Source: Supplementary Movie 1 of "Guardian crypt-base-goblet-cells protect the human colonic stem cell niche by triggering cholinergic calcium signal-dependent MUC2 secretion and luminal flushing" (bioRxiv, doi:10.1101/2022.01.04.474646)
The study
The authors isolate crypts (tube-shaped epithelial glands) from healthy human colonic mucosa, culture them in Matrigel, and study how cholinergic stimulation affects intracellular calcium and secretion in the epithelium. Crypt-like organoids are also used.

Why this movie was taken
It is part of the basic description of the calcium response of a whole crypt. One human colonic crypt is loaded with the calcium dye Fura-2 and stimulated with carbachol (10 µM), an acetylcholine analogue. Imaging is widefield epifluorescence (×40 objective), so single cells may not be resolved. There is a single panel showing the Fura-2 ratio in pseudocolour; a higher ratio means higher cytosolic calcium. No colour key is visible in the frames seen; blue is presumed low and yellow to red high. The white dashed line is not explained in the caption. The caption gives time = 120 s; no clock or scale bar is visible, and the moment of carbachol addition is not marked in the frames seen.

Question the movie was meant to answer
Does calcium change in the crypt after carbachol, and if so, where and when?

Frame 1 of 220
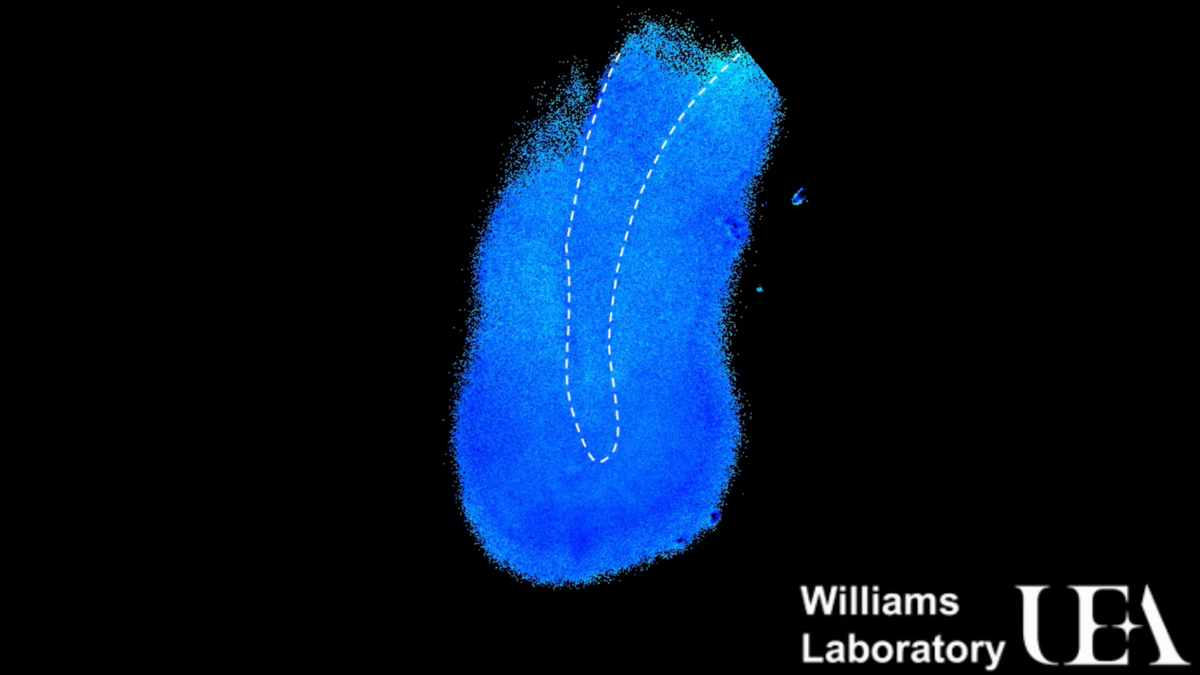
The epithelium of this colonic crypt is at rest, with its cells holding cytosolic calcium low from the blind base to the open end: the Fura-2 ratio is low and nearly uniform throughout. A crypt is a single layer of cells wrapped around a narrow lumen, which the dashed line probably traces because it ends blindly just above the rounded base. From other work, stem cells and their dividing progeny occupy the base, with some mucin-secreting cells among them (shown in mouse colon, PMC12237016), while most goblet cells and absorptive colonocytes mature toward the mouth. Their apical membranes face the lumen and their basal membranes face outward, here toward the Matrigel.

In the gut, acetylcholine from nerves and some epithelial cells acts on muscarinic receptors, mainly M3 in this epithelium. Gq and phospholipase C then generate IP3, which opens calcium stores, and the rise drives mucus and fluid secretion. Carbachol mimics this signal but resists cholinesterase, so the experiment asks which cells answer first and whether calcium spreads.

The ratio is slightly lower around the base than in the upper wall, but this difference is too small to call a resting gradient, especially as widefield light mixes overlying cells and dim edges give noisy ratios. No cell or region shows a calcium transient yet, so this serves as the baseline.

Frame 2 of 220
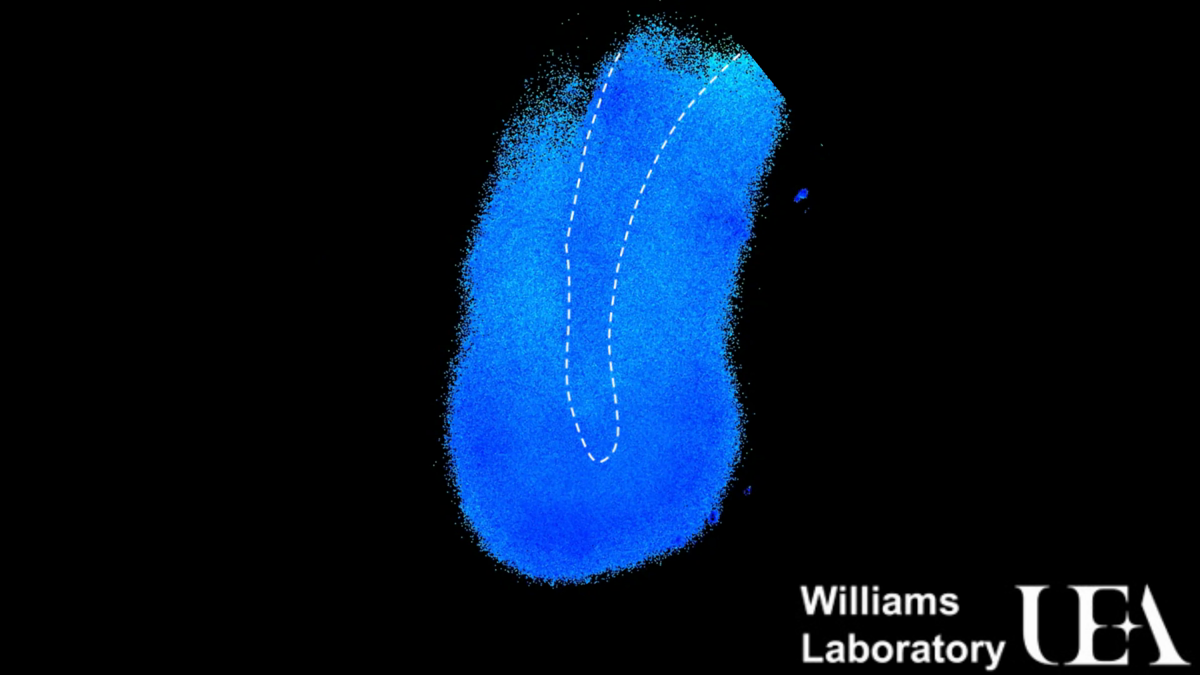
The crypt epithelium is still at rest: no cell or region has raised its cytosolic calcium, and the Fura-2 ratio stays low from the blind base to the mouth. Both upper walls read very slightly higher, and the outline of one reaches a little further out. That shift is broad and faint, and it comes with the dim margin crossing the detection cutoff, so a small change in dye signal, focus or position explains it better than calcium release.

The slightly lower ratio around the base persists, so it is not just frame-to-frame noise. It could still come from differences in tissue thickness or background rather than lower resting calcium in the stem-cell region. Either carbachol has not yet reached the basal receptors, or IP3 has not yet built up enough to open the stores; with addition unmarked, these frames cannot separate the two.

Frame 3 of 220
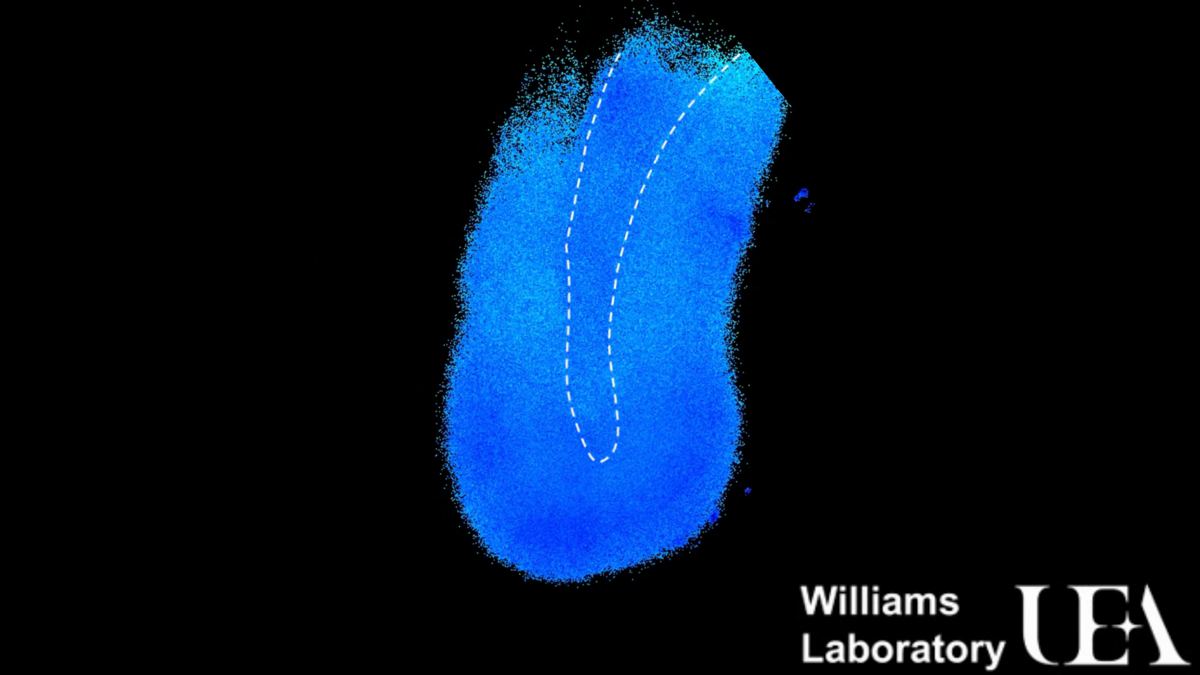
The crypt epithelium stays at rest, with cytosolic calcium low from base to mouth and no cell or group of cells starting a transient. The margin of one wall again reaches slightly further out, and the Fura-2 ratio across that wall edges up with it, by less than 1% of the rise later reached at the base. The change is spread along the whole wall rather than starting in particular cells, which fits a small change in position or dye signal better than calcium release.

The slightly higher ratio in the wall at the mouth was already there and has not advanced down the crypt, so it is not the front of a calcium wave. If the 220 frames span the stated 120 s evenly, only about a second has passed since the first frame. A stable ratio over so short a time probably means the cells' calcium pumps are balancing leak into the cytosol, but it cannot show whether carbachol is present yet.

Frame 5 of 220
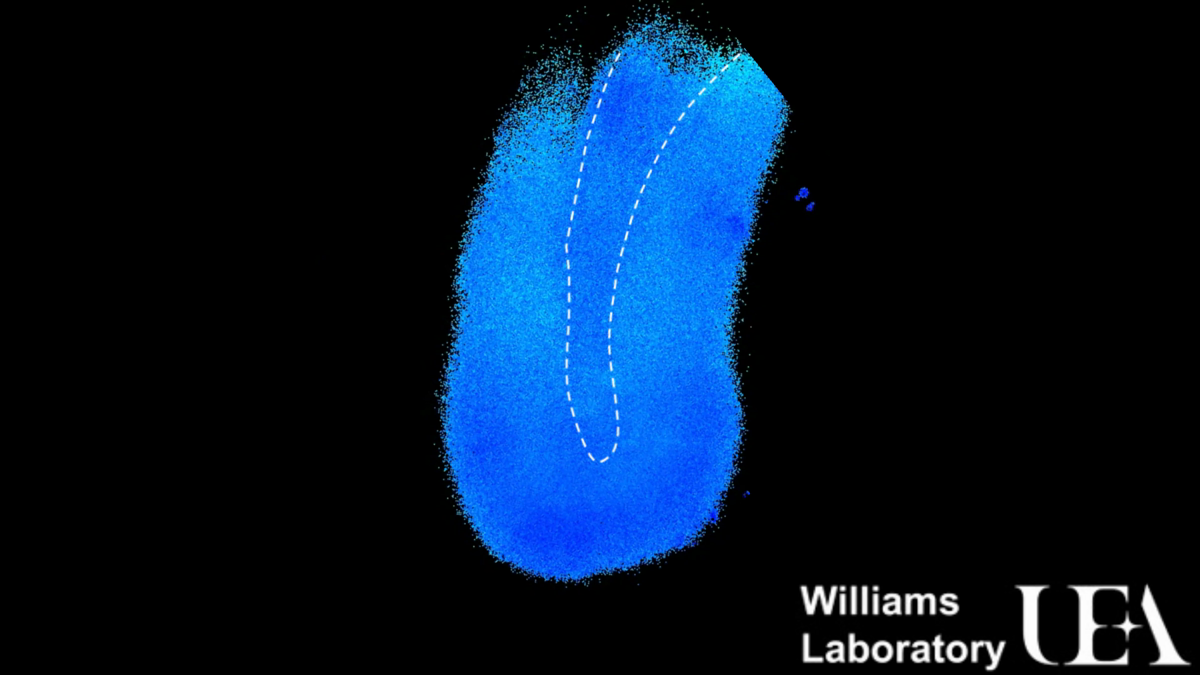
The crypt epithelium is still holding its cytosolic calcium at the resting level, and no cell or stretch of wall starts a transient. The Fura-2 ratio in the upper wall and at the mouth is at most marginally higher than before. That drift is faint and diffuse, with no sharp front moving from cell to cell. Store release through IP3 receptors would be expected to produce a steeper rise that starts in particular cells, although widefield blur could hide a very small, early one.

The lower-ratio patches around the base and at the outer edge of one wall stay in place. They therefore reflect lasting local differences in the tissue or its dye signal, not brief calcium dips. If the upper-wall drift keeps growing, it could turn out to be the first sign of a response; for now it is within what small changes in signal or position could produce.

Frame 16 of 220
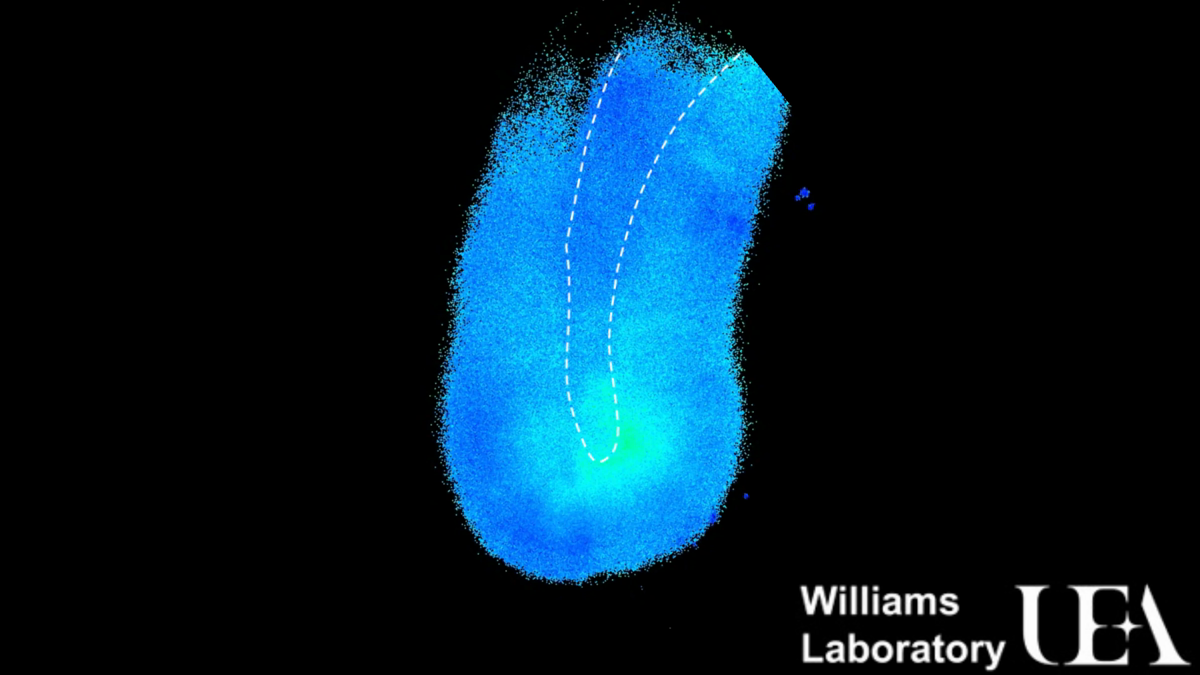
Cells at the crypt base have begun to release calcium, and the response starts on their luminal side, around the blind end of the lumen. The Fura-2 ratio first rises faintly on one side of the lumen tip, then climbs more steeply and spreads around the tip, toward the basal surface and a short way up the adjoining wall. If the frames span 120 s evenly, this takes about four seconds. A small patch of the upper wall on the same side, near the mouth, starts to rise almost as early but far more weakly, while the band of wall between stays near rest. A few upper cells therefore probably answer carbachol themselves, not through a wave from the base.

Carbachol probably reaches receptors on the basal membrane, yet calcium rises first near the apex. A confocal movie of another crypt from this study shows the same luminal start. In pancreatic acinar cells, IP3 receptors populate the apical endoplasmic reticulum (PMC2887489); a similar arrangement is possible here. Spread at the base could reflect waves within cells, coupling between neighbours or staggered responses. Widefield overlap prevents assigning the start to stem cells or a secretory neighbour.

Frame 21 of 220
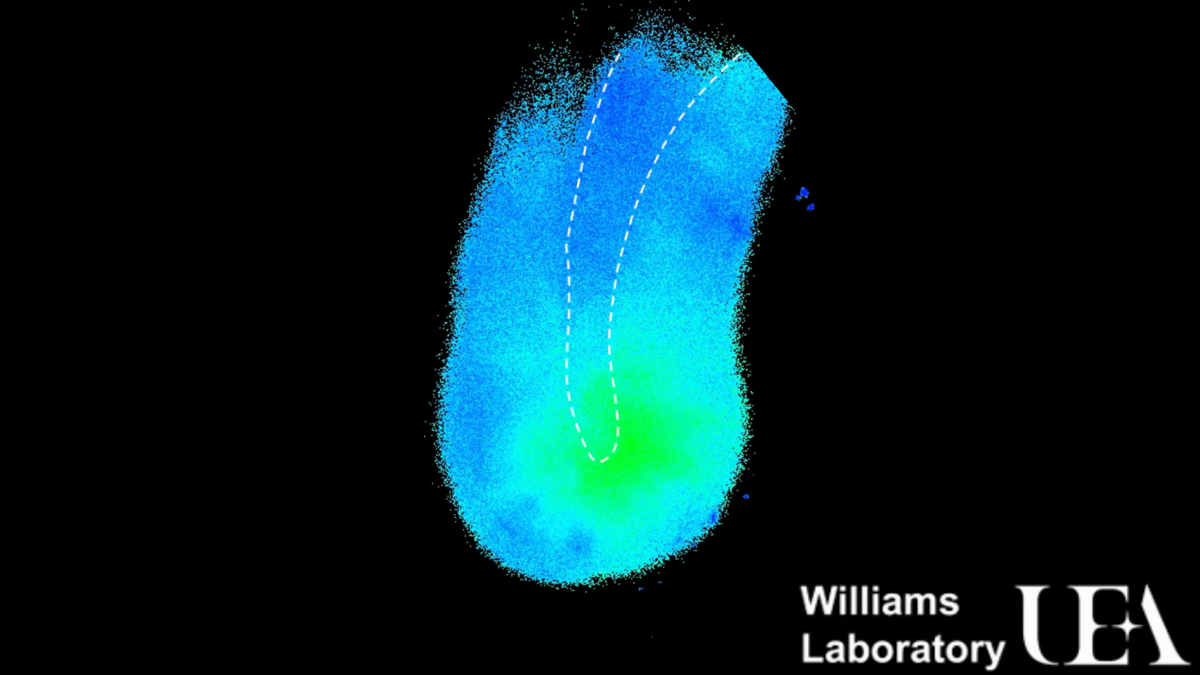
Cells at the crypt base are strengthening their calcium response, and it is spreading out from the lumen tip unevenly. Over roughly 2.7 seconds, if frames are evenly spaced, the Fura-2 ratio climbs steadily at the original site. The rise extends through the wall on that side to its basal edge, around the tip and up the lower wall. The opposite wall's outer edge and two patches near the basal surface lag, while the upper crypt barely changes.

The strongest signal stays where it began, so calcium is still being released there as the response widens. IP3 receptors are probably driving this, with released calcium sensitising neighbouring receptors and carrying the rise from apex to base within cells. The unequal walls suggest that cells differ in receptor number, IP3 production or carbachol access. Widefield overlap explains signal inside the lumen outline and makes the apical origin less certain, because cells above and below the tip also contribute there.

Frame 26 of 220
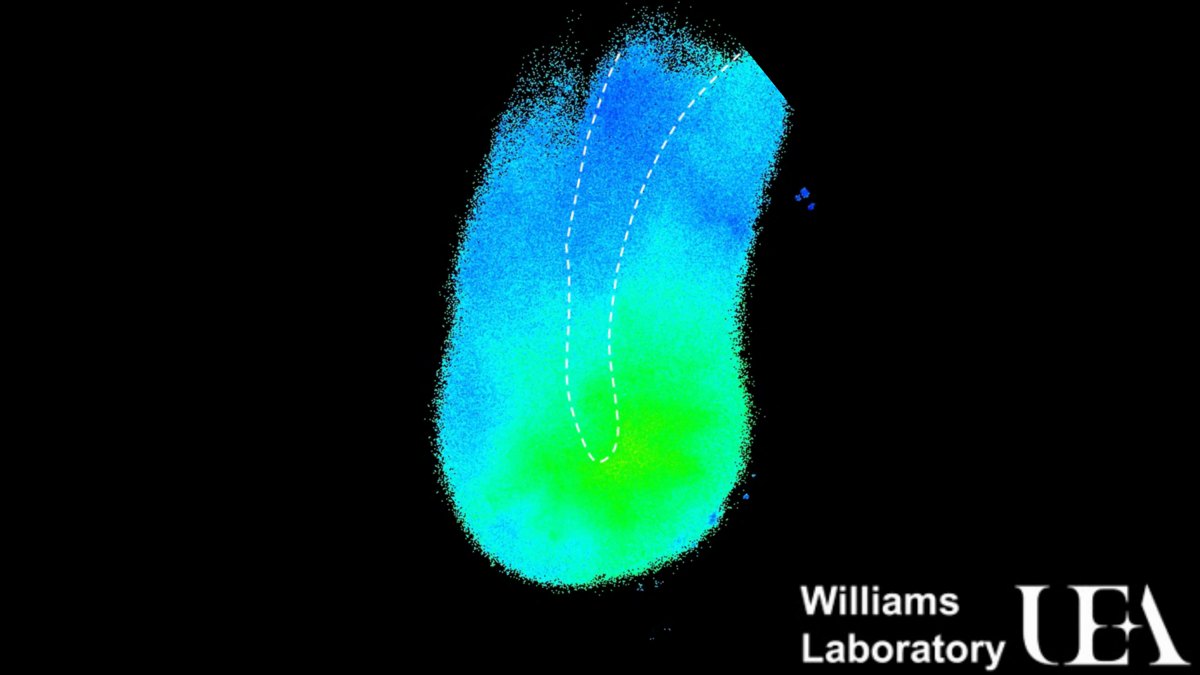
Cells throughout the crypt base are now joining the calcium response, including those that lagged. Over about 2.7 seconds, if frames are evenly spaced, the Fura-2 ratio keeps climbing beside the lumen tip, still its highest point. The strong rise reaches both sides of the tip and much of the basal wall. The two low patches near the basal surface fill in, so cells in or over them were slower or weaker, not unresponsive.

The response also climbs the wall on the originating side to about mid-crypt, while the opposite wall's outer edge rises only modestly and the mouth hardly changes. Calcium grades upward without a sharp front. That could mean a spreading signal blurred by widefield overlap, or cells responding independently, with those near the base more sensitive to carbachol. The continuing rise implies that calcium release, and possibly entry, still outpaces the pumps. Such calcium could trigger secretion, but the ratio does not report it.

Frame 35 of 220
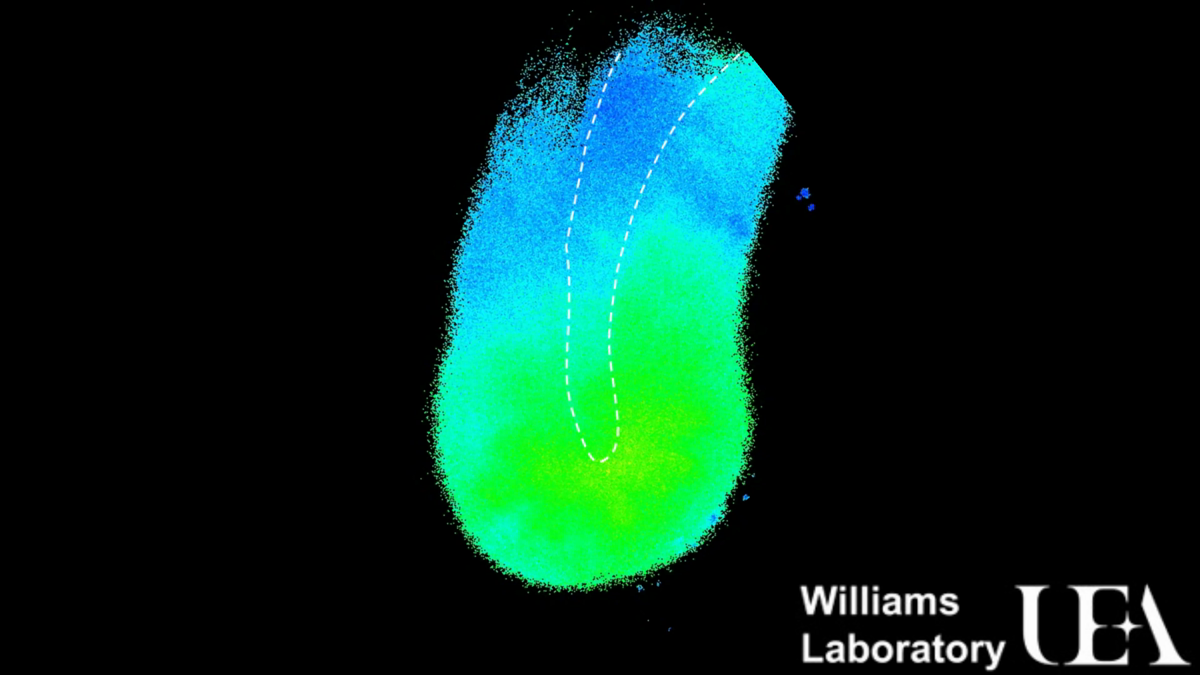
The cells that responded first are now approaching a plateau, while cells below the lumen tip, higher up the crypt and in the lagging wall are still raising their calcium. Over about five seconds, if frames are evenly spaced, the Fura-2 ratio beside the lumen tip rises a little further and then levels off. In those cells, pumping into stores and out of the cell is probably beginning to match release, perhaps as stores empty or IP3 receptors become less active.

Meanwhile, the opposite wall's outer edge catches up across the lower crypt, so its cells were late rather than unresponsive. The rise climbs past mid-crypt on the originating side and less far on the other. The upper wall near the mouth on the originating side also keeps rising slowly, still above a band of lower calcium, so it is no longer at rest although the main response has not reached it. A small, faint patch over the mid-crypt lumen rises ahead of its surroundings. It may be a cell above or below the lumen responding on its own, which hints that contact with an active neighbour is not always needed, but widefield overlap leaves coupling possible.

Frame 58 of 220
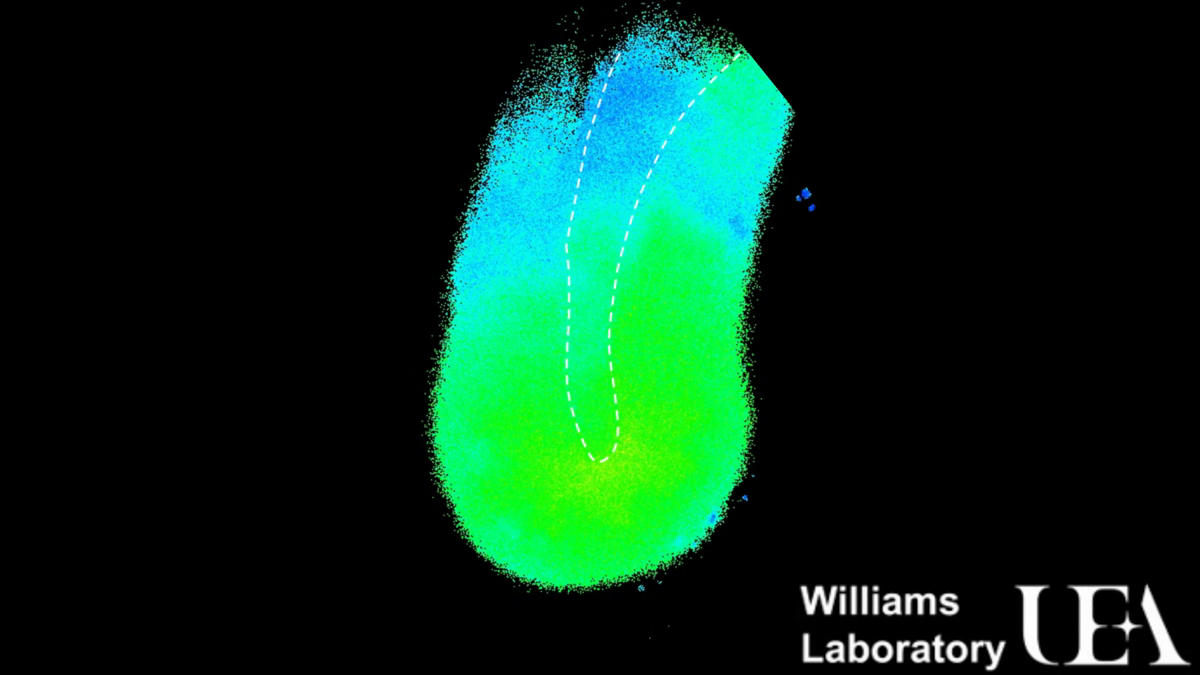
The crypt's calcium response has moved into a slower phase: cells at the base hold their calcium high while cells further up keep filling in. Over about 12.5 seconds, if frames are evenly spaced, the Fura-2 ratio stays level where the response began but creeps up in cells just below the lumen tip, so the highest point starts to shift toward the wall that had lagged. Release, probably now helped by store-operated calcium entry, is roughly balancing the pumps in the first responders.

On the originating side, the upper edge of the response hardly advances past mid-crypt; cells below it mainly strengthen in place. The opposite wall catches up from below, and the patch over the mid-crypt lumen grows and merges with the rise beneath it.

The wall at the mouth on the originating side also rises gradually, while the band between it and mid-crypt stays lower. A single wave climbing from the base would not leave this gap, so upper cells probably respond to carbachol themselves, and more weakly. The gap remains when each region is compared with its own resting ratio, so the mouth's higher starting ratio does not create it, although its dim margin is noisy.

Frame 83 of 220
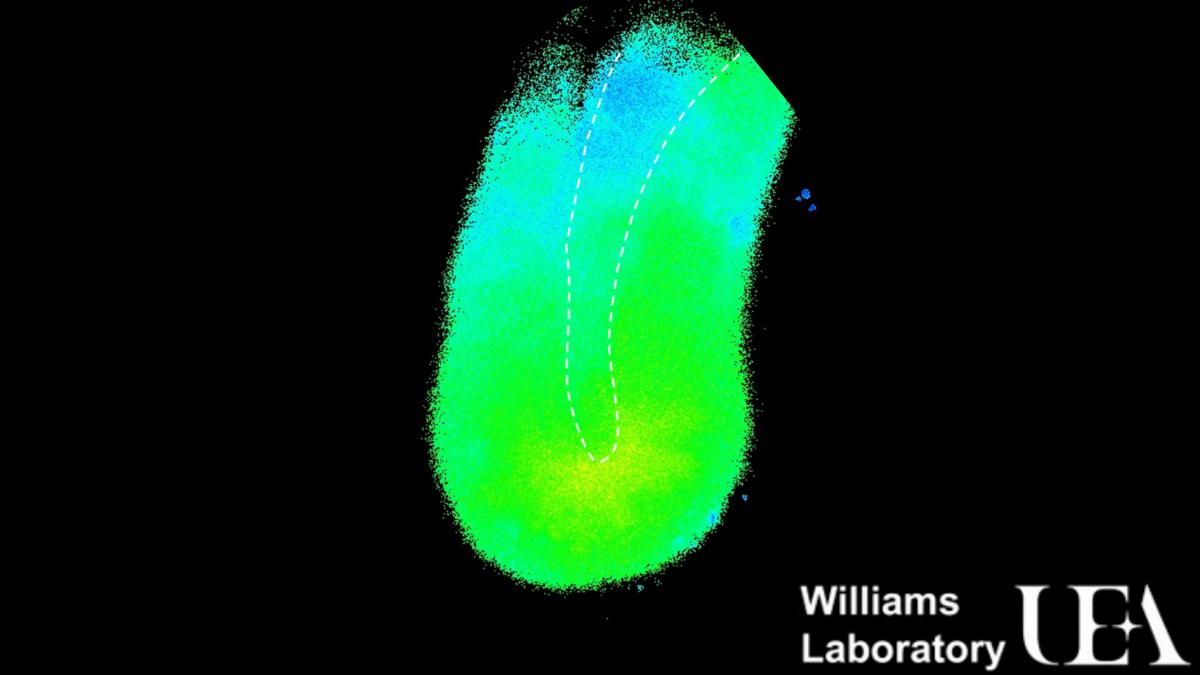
The crypt is sustaining its calcium response and slowly strengthening it, with cells at the base climbing again while both upper walls keep filling in. Over about 13.6 seconds, if frames are evenly spaced, the Fura-2 ratio rises around the lumen tip, including the first responders, which had been level for about 12 seconds. The highest point now lies just below the tip, displaced from the starting site toward the wall that had lagged by roughly one-sixth of the crypt's width. Continued release plus store-operated entry through Orai channels could drive this second climb, but only removing external calcium would separate them. The outer basal rim rises about half as much, and part of the mid-crypt wall on the originating side holds almost steady, which argues against a uniform drift in dye signal.

On the originating side, the mid-crypt edge softens as cells above it rise, rather than marching upward. The opposite wall now rises near the mouth while a band below it lags slightly. This shallow dip resembles the gap on the originating side and weakly supports upper cells responding to carbachol themselves, though the dim margin there is noisy. The region over the upper lumen remains lowest.

